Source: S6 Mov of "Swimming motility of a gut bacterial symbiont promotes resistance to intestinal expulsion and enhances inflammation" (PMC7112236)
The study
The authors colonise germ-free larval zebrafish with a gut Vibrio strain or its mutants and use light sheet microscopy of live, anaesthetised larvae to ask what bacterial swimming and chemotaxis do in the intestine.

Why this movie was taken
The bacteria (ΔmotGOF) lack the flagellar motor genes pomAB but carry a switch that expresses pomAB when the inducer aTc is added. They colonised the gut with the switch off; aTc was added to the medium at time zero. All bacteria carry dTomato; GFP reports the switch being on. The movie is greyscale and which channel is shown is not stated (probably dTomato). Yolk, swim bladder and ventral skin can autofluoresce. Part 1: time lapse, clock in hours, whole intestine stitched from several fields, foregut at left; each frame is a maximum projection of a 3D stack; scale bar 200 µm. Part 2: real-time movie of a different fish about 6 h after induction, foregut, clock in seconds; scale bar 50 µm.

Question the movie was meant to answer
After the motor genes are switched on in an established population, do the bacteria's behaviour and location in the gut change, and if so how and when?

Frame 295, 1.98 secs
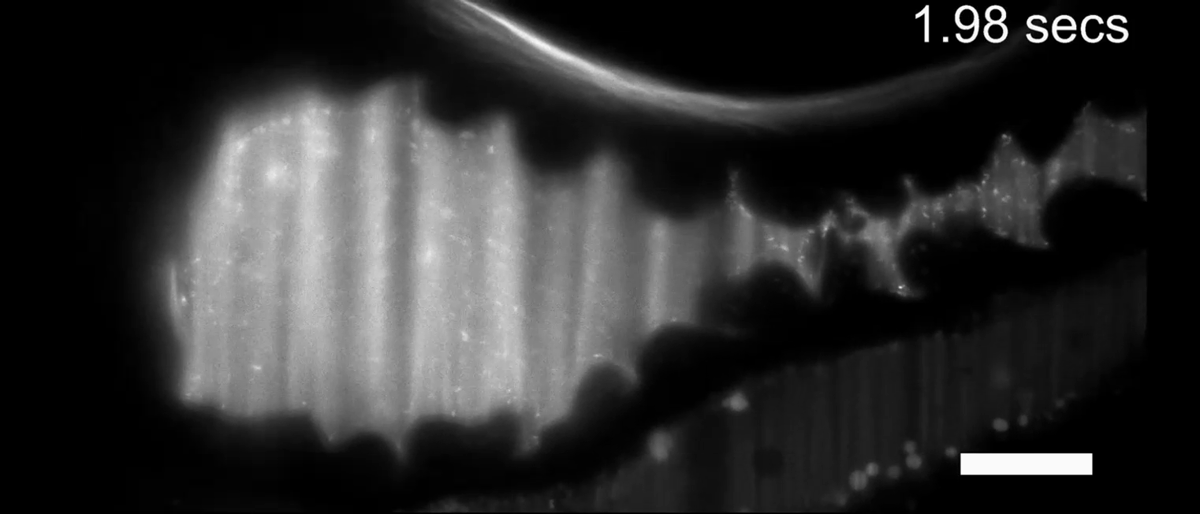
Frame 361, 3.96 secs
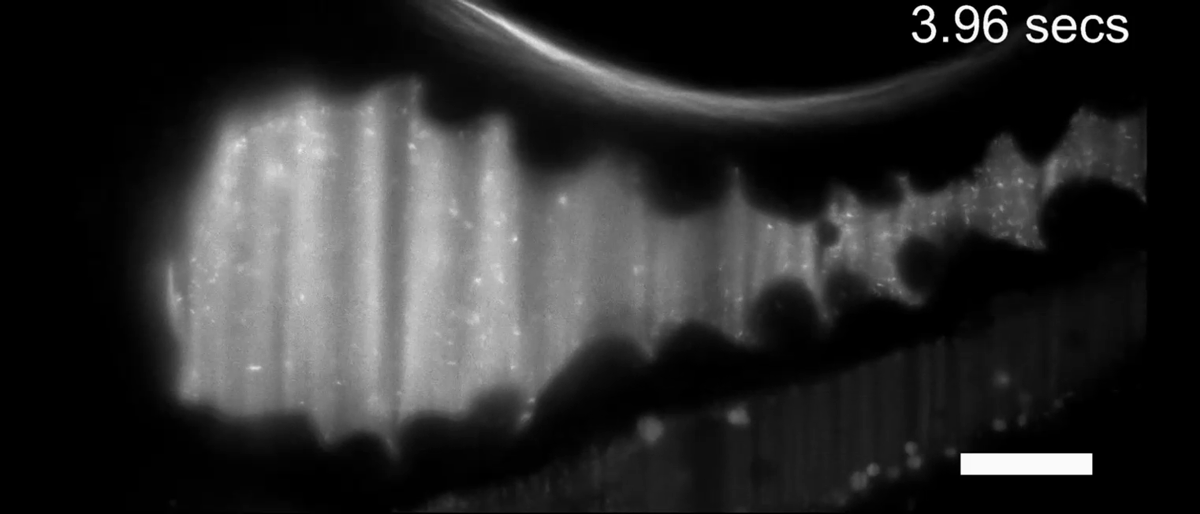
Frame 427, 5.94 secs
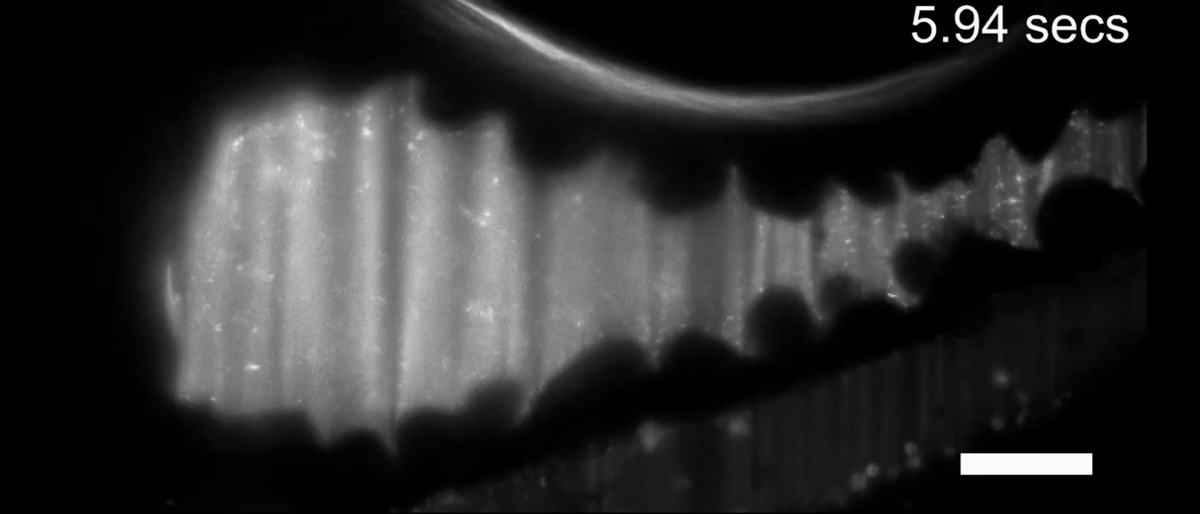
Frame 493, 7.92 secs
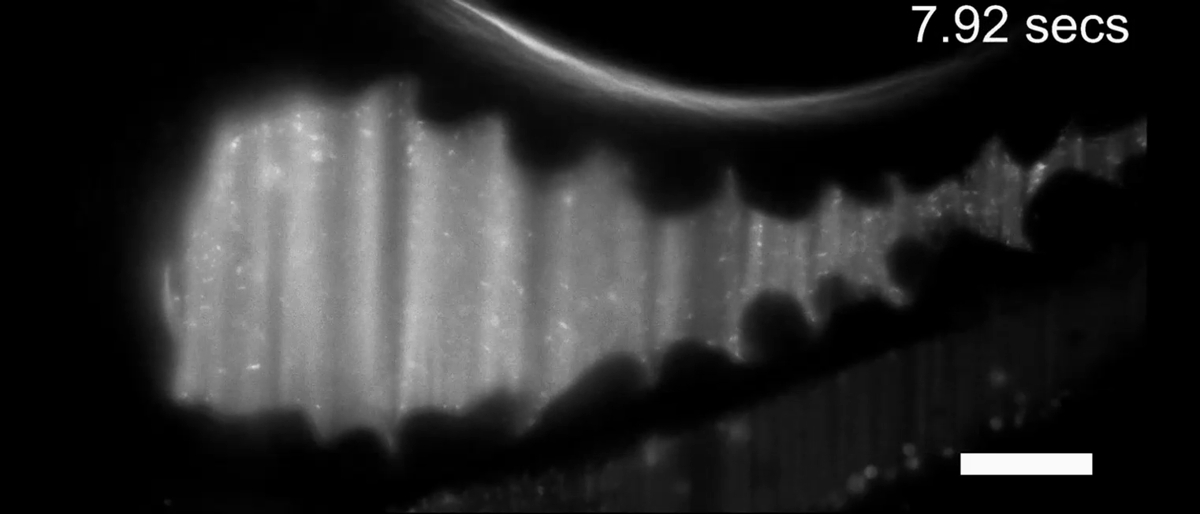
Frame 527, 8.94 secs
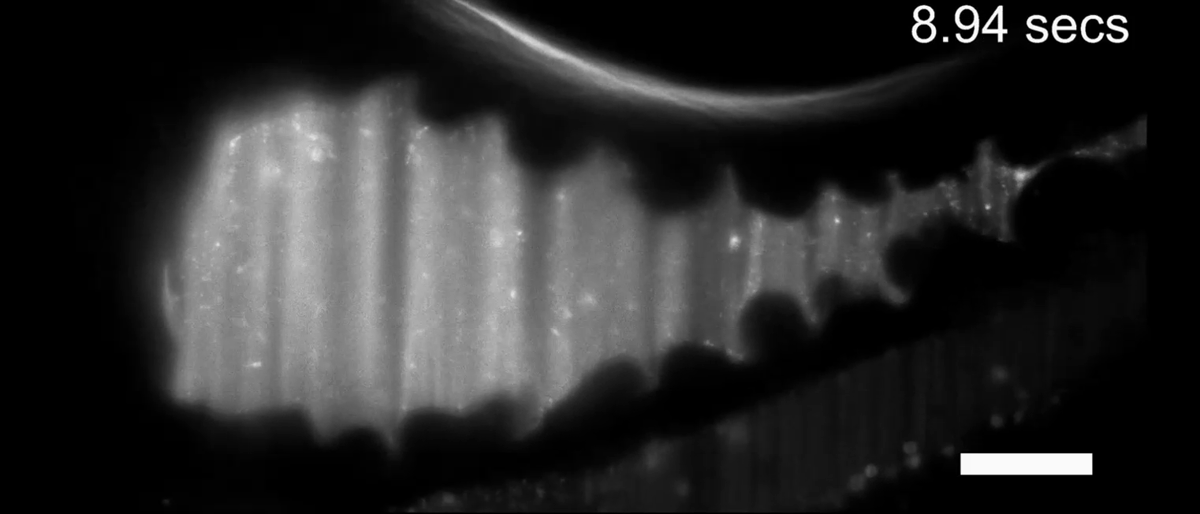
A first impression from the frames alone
Headward contraction pumps neck bacteria toward the bulb at about swimming speed. Seen: as the midgut end narrows and closes, most neck cells and a bright clump move headward at roughly 10 to 20 µm/s, after moving tailward while the neck opened. Established: retrograde motility is described in the larval zebrafish gut. Inference: the gut may feed bacteria to the foregut, and swimming may matter mainly for not being carried back when flow reverses, a ratchet rather than upstream swimming.

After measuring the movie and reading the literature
Gut squeeze can push bacteria headward without swimming
In one fish, moving bacteria behind the foregut bulb were mostly carried headward as the narrow gut behind them closed, and in another fish bacteria that cannot swim were carried the same way, so a gut squeeze is enough to explain it.

Not tested, and not testable here: whether the gut feeds bacteria to the foregut over whole cycles, and whether swimming acts as a ratchet. Both need beads or motile and non-motile cells in one gut over many cycles.

What is seen is one contraction in one fish whose Vibrio had regained their motor about six hours earlier. The field is steady. After 4.5 s, as the gut tailward of the neck narrows from about 900 to about 400 µm², 572 of 759 moving track segments go headward, against 236 of 608 before (area). A clump is carried 18.7 µm in 0.9 s. The first reader's event is therefore real, though it begins near frame 389, its 10-20 µm/s fits only the faster tracks and the clump, and 187 moving segments still went tailward.

The cause is inferred, with one good control. In the Δmot clip of S1 Mov, cells that cannot swim do the same in one fish: 4 of 61 moving segments headward before, 77 of 94 while the distal gut pinches shut, 2 of 44 afterwards. A clump there moves 26 µm headward at about 18 µm/s. Speed left after subtracting drift is about 7 µm/s in the switch-on fish but 1.3-2.9 µm/s in Δmot outside the sweep, so the tracking does distinguish swimmers. Swimming is thus not needed for a sweep of this size.

Several results limit this. Correlation with distal area change is high but cannot order events in the switch-on fish. Area loss predicts faster flow than measured late in the clip. S7 drifts headward in the neck, to -3.6 µm/s, with no distal shrinkage by an unvalidated mask. S5 reverses from +7.6 to -1.9 µm/s with closure unchecked. Wild type is mixed and Δche shows none. Summed drift is headward in the neck but tailward at the bulb junction and nil in the rear bulb, and Δmot rebounds: this resembles sloshing, with net pumping unknown.

Figures 2, 3, 5 and 7 plot distributions, abundances and host response, never flow; the passages read describe packing and expulsion. Retrograde propulsion at this junction is already stated in print (PMC6357389). What remains new is small: sub-second tracks suggesting that headward movement of gut bacteria in short clips is not by itself evidence of upstream swimming.

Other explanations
(a) Headward swimming or chemotaxis as main driver in this clip: ~8%. Against: similar sweep in Δmot, a clump moves along, direction reverses with lumen shape. Not excluded as a small addition, because different fish were compared.
(b) Stage, focus or wall motion only: ~5%. Bladder stable; cells cross near-vertical fold landmarks. Near x~1040 the wall itself moves headward after frame ~490, so spots there are partly wall.
(c) Bulb or whole-gut motion rather than midgut closure drives the flow: ~15%, overlapping with passive carriage. S7's drift without distal shrinkage favours it; rear-bulb area growing while distal area falls speaks against it here.
(d) Net headward pumping per cycle: ~12%, untested. Fixed-position drift summed over 9 s is -12.7 ± 1.5 µm in x 740-1040, but +9.5 ± 4.2 at the bulb junction and -0.6 ± 3.3 in the rear bulb; Δmot rebounds tailward.
(e) Swimming as ratchet: ~15%, untested.

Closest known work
Nearest opened: PMC6357389, which states, citing earlier work, that the bulb to upper-intestine transition is a key region where anterograde and retrograde propulsion meet, and saw bead sloshing there in shank3 mutants but not wild type at one stack per minute. Same place and idea; left as new are sub-second tracks of bacteria, motile and non-motile.
Opened: PMC4961409 (same lab, Vibrio little affected by contractions, Aeromonas aggregates displaced; no headward cell velocities in the passages read). PMC10998401 (E. coli measured only when peristalsis had ceased). PMC8821699 (ascending and descending Ca2+ waves in gut muscle, no bacteria). PMC11708011 (Vibrio raises contraction amplitude, tissue only). PMC13229379 (peristalsis not examined).
Not opened: Kikuchi et al. 2020 on anterograde and retrograde peristalses in larval zebrafish, seen only as a reference in PMC10998401 and possibly closer; PMC9492717, reciprocating flow in C. elegans.

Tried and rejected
Automatic clump following failed and was redone with a directional window checked against independent maxima. Yolk registration was unusable. Flow predicted from upstream area change was implausible, and the downstream estimate fits only early. Lag correlation could not order cause and effect in the switch-on fish. S7 distal-area mask not validated. S5 clip has very many detections in dense haze, so its counts are rough. Net transport per cycle not obtainable: the clip is shorter than a cycle.

